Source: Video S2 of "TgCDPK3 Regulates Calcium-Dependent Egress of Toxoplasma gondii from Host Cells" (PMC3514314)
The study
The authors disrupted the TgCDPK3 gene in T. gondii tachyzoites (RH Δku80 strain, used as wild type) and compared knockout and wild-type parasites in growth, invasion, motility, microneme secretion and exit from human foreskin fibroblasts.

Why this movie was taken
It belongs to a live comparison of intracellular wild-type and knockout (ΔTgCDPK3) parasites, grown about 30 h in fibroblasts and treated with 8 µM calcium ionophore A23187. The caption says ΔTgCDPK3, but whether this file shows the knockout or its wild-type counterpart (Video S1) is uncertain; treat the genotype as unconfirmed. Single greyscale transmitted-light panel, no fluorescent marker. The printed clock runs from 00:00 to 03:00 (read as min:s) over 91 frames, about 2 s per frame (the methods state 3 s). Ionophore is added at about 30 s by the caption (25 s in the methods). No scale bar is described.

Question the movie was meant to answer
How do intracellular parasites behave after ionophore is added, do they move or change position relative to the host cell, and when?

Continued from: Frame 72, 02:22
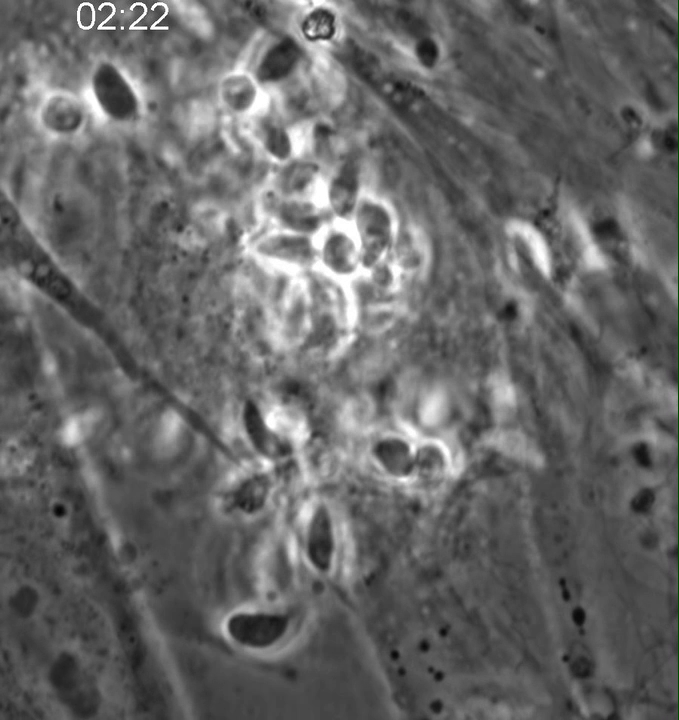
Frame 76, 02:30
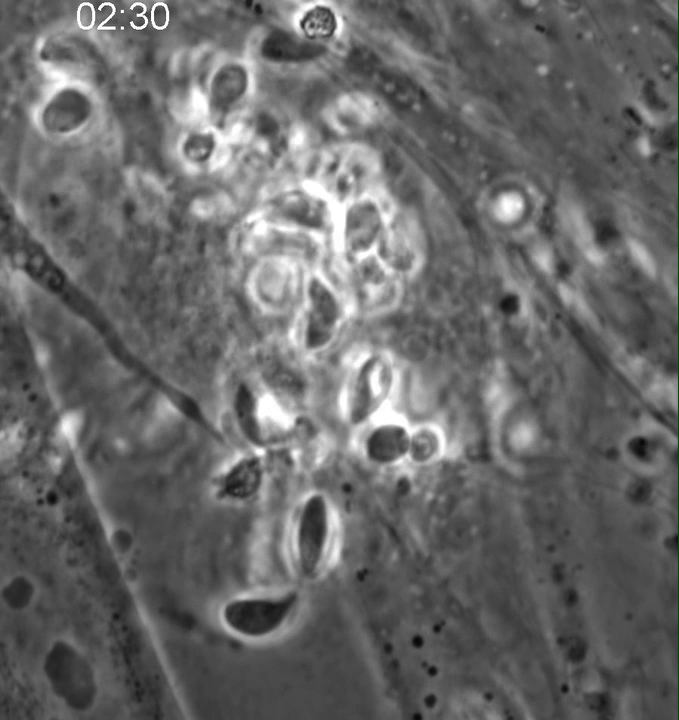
The tachyzoites held back in the middle rosette are now breaking free, about 108-116 s after ionophore probably went in at 00:34, so at least one straggler was delayed rather than permanently stuck. The round central parasite loses its shape by 02:26, and at 02:28 a sharp, tapered one lies just outside the group, toward the lowest cluster. By 02:30 a parasite lies farther along the same path. If these are one cell, it travelled roughly two body lengths in about 6 s, far faster than its neighbours shifted, as expected of an abruptly released glider. Its departure may have loosened the rest: the petal pattern is disrupted, although several parasites remain packed there and part of the change is focal.

Beyond the upper group, the outer parasite glides outward about a body length, curving and leaving focus, while its companion tips from end-on to oval. Near the lowest group, others still barely travel. Late but fast release suggests that a remaining tether or membrane, rather than a weak motor, held this parasite back, though delayed motor activation remains possible. In other work, A23187 makes the actin network joining the parasites collapse before exit, and the residual body is left behind (PMC5375643).

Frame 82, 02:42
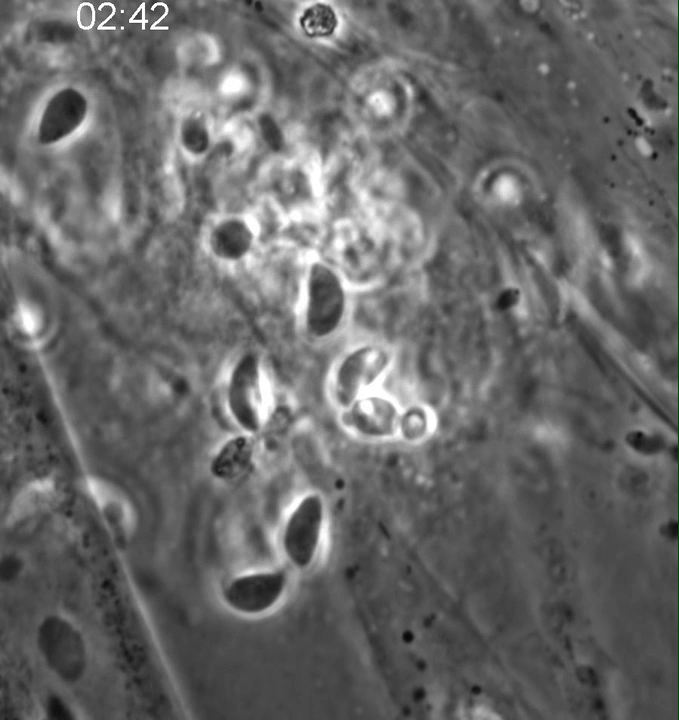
The tachyzoites are still motile about 116-128 s after ionophore probably went in at 00:34, but gliding does not carry every parasite away. The one beyond the upper group swings upright by 02:34, then glides back most of a body length toward the old clusters by 02:36 and is lost from view at 02:38. This fits calcium driving the motor without setting a direction: curved gliding can turn a freed parasite back.

The middle rosette's remaining petals become unrecognizable by 02:34-02:36. Further release is probable, but focus rises as the neighbouring process fades, so some parasites may remain below. A round profile at its edge from 02:38 enlarges by 02:42, probably a parasite rising end-on. The crescent below stays put.

The lower stragglers creep together toward the middle group, about a third of a body length in 12 s, along with a granular body and the neighbouring fibroblast's probable nucleus. Cells on the far side of the field do not move over the same interval, so this is not stage drift. It continues the contraction of the infected cell and its neighbours seen since about 01:56-02:04, which carries the lower parasites; they are not gliding there. Raised host calcium or loss of the lysed cell's anchorage could each cause it.

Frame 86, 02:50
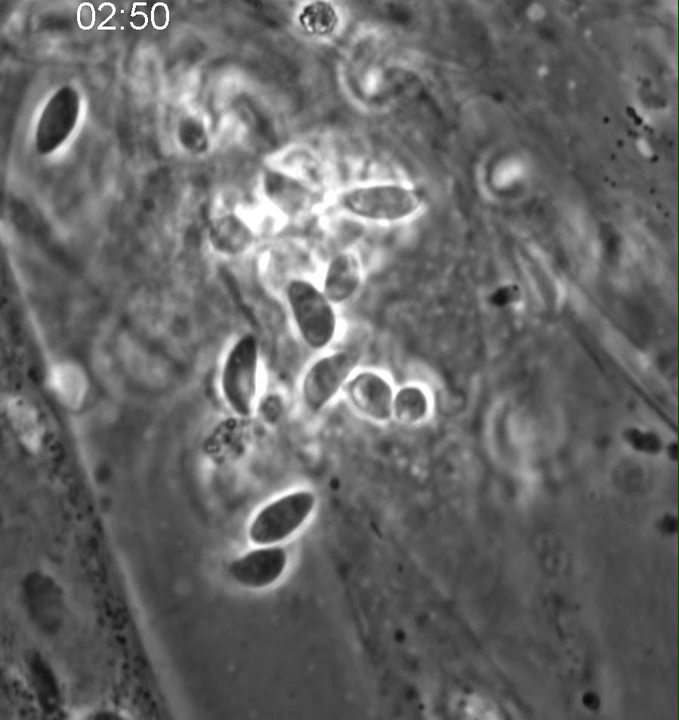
Exit is still incomplete about 128-136 s after ionophore probably went in at 00:34: more stragglers now pull out of the old clusters. In the granular central mass, a slender parasite and an oval one resolve at 02:48. By 02:50 the slender one has swung to point outward and advanced roughly a third of a body length, while the oval one tips and shifts slightly. Their appearance is partly focal, as the round parasite opposite blurs, so they probably lay below, as suspected at 02:42.

Beside the neighbouring fibroblast's edge, a blurred parasite glides back about a body length toward the lowest group by 02:48, another case of undirected gliding. One of the lower pair tilts steadily from upright to oblique without leaving.

The neighbouring fibroblast's probable nucleus shifts about half a parasite length, the granular body beside the lower parasites about a third, and structures on the far side hardly at all. This uneven displacement rules out simple stage drift and means the ongoing contraction extends into the neighbouring cell. Whether calcium drives it, or tension released when the infected cell gave way, cannot be seen here.

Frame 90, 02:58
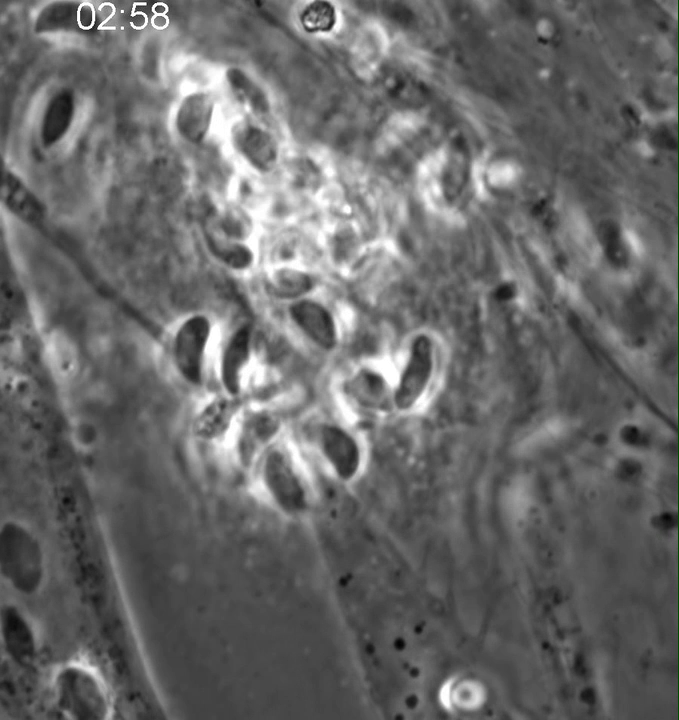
The tachyzoites are still motile about 144 s after ionophore probably went in at 00:34, but they disperse unevenly. The slender parasite leaving the central mass glides outward about a body length over the interval, fastest after 02:56, swinging upright as it goes. One near the lowest group, stationary until 02:56, apparently jumps a body length toward the outer pair by 02:58: another abrupt release after a long hold. A neighbour tips from end-on through oval to a flat spindle with little travel.

The outer lower pair pivots and moves back toward the cluster by more than half a body length by 02:54. The host material beside it is carried only a small fraction of that distance, so the pair is gliding, and again the calcium-activated motor supplies thrust without direction. A teardrop-shaped parasite appears beside the dark process by 02:56; it probably glided in, though its path is unseen.

Lower focus from 02:54 exposes three upper parasites, probably stragglers rather than arrivals. The neighbouring fibroblast's nucleus and a granule lying along its edge slide together, although the edge line itself shifts little, so the cell is probably being drawn lengthwise toward the old clusters rather than only contracting inside. Incomplete dispersal within 2.5 min does not argue against wild type.

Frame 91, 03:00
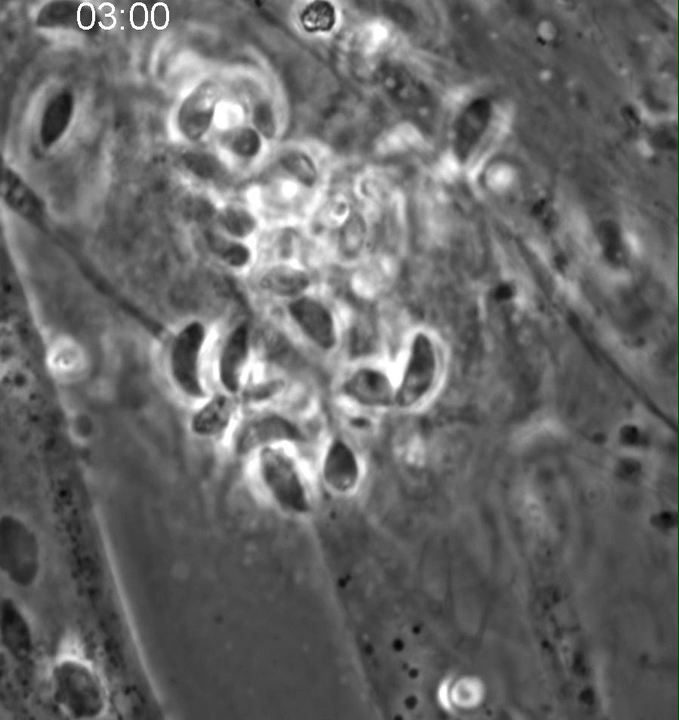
The tachyzoites are still gliding and pivoting when the record ends, about 146 s after ionophore probably went in at 00:34, so the motor remains active and exit is unfinished. The slender parasite leaving the central mass advances roughly another two-thirds of a body length in 2 s, angling outward: sustained gliding, now clear of the cluster. Others turn without travelling far. At the lowest group one becomes a teardrop and shifts slightly, its neighbour shows as a flat crescent, and the inner member of the outer pair becomes a pointed spindle, all probably rolling or tilting while held or lightly attached.

Around the upper site, several parasites surround a bright centre inside a curved rim. A focal change contributes, so this could be surviving vacuole or optical halo, not a re-formed rosette.

Overall, visible movement began about 40-50 s after ionophore and exit about 56-68 s, asynchronously, and the host cells contracted after exit had begun. So prompt an onset is probably wild type. The paper's parasites filed as wild type (Video S1) instead remain in their vacuoles for 10 min, which suggests that the two files were exchanged; nothing in this movie marks the genotype directly.

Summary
Toxoplasma* tachyzoites multiply inside vacuoles in a fibroblast, grouped around shared residual bodies with motility off. A23187 raises calcium directly. In other work this triggers microneme secretion, PLP1 damage to the vacuole membrane and actomyosin gliding; none of these molecules is visible here. Ionophore probably entered at about 00:34, when illumination fell by a third, focus jumped and a floating object was swept away. Until about 01:08 the rosettes held their order. By 01:16-01:24 parasites had probably begun twisting within the groups. From 01:30 the clusters broke up in sequence, the upper rosette before the middle one. A first free parasite stood out by 01:36, and intact crescents spread outward by 01:42. Afterwards parasites glided in bouts, turned, tipped or stayed put. A central group lingered and began releasing late (02:26-02:30), and some parasites still remained at 03:00.

The fibroblasts then contracted. From about 01:56, some 20 s after the first parasite was free, landmarks near the lower parasites were drawn toward the old clusters. By 03:00 they had moved more than two parasite lengths relative to distant cells, carrying parasites with them and opening a smooth area below.

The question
The movie answers clearly that the parasites move after ionophore and leave their original positions. It answers only partly exactly when, and where they go relative to host membranes. At 00:36 (and still at 01:00-01:08) the rosettes are intact. Rearrangement at 01:16-01:24, about 40-50 s after addition, is probable: all three rosettes lose their pattern while uninfected cells keep theirs. Exit from the clusters is clear by 01:32-01:42, about 58-68 s after addition, and 01:50 shows separated parasites. Frames 02:30 and 03:00 show continued but incomplete dispersal. Host-membrane rupture is unseen, so some apparently free parasites may still lie within or under host remnants.

The genotype is probably wild type, against the caption. In other work over 95% of wild-type vacuoles had lysed after 2 min in A23187, against under 5% in an egress mutant later traced to TgCDPK3 (PMC3510250). The companion file captioned wild type (Video S1) keeps its parasites inside vacuoles for 10 min, as do the ΔTgCDPK3 parasites of Video S3. The S1 and S2 files have probably been exchanged, though nothing in this movie marks the genotype.

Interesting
1. Groups under the same ionophore left at different times, and a late leaver moved fast (02:26-02:30). Residual-body tethers or intact vacuole membrane may limit release more than motor strength. In other work A23187 collapses the actin network joining the parasites before exit, and the residual body stays behind (PMC5375643). Staggering is fairly certain, although focus hides stragglers; the cause is a guess. Image a calcium reporter with vacuole-membrane and actin or residual-body markers, and compare Δplp1 parasites.

2. Some freed parasites curved back toward the old clusters (02:34-02:36, 02:48), and one outer pair returned by 02:54 faster than the host material beside it moved. Calcium may supply thrust without direction, so dispersal would depend on chance or surroundings. Confidence is moderate, since host contraction carries other parasites the same way. Track them in three dimensions against a host-membrane marker.

3. Fibroblasts contracted unevenly, most near the lower parasites, and far more than stage drift explains. Contraction is certain; its cause is not. It followed the start of exit, so it probably did not start egress. In the Video S1 file, where ionophore was added but no parasite left, cells shifted almost uniformly over the same period, which favours an effect of egress or host-cell rupture over ionophore alone, although these are single dishes. Test ionophore on uninfected cells, and inhibit host myosin II while checking parasite motility separately.

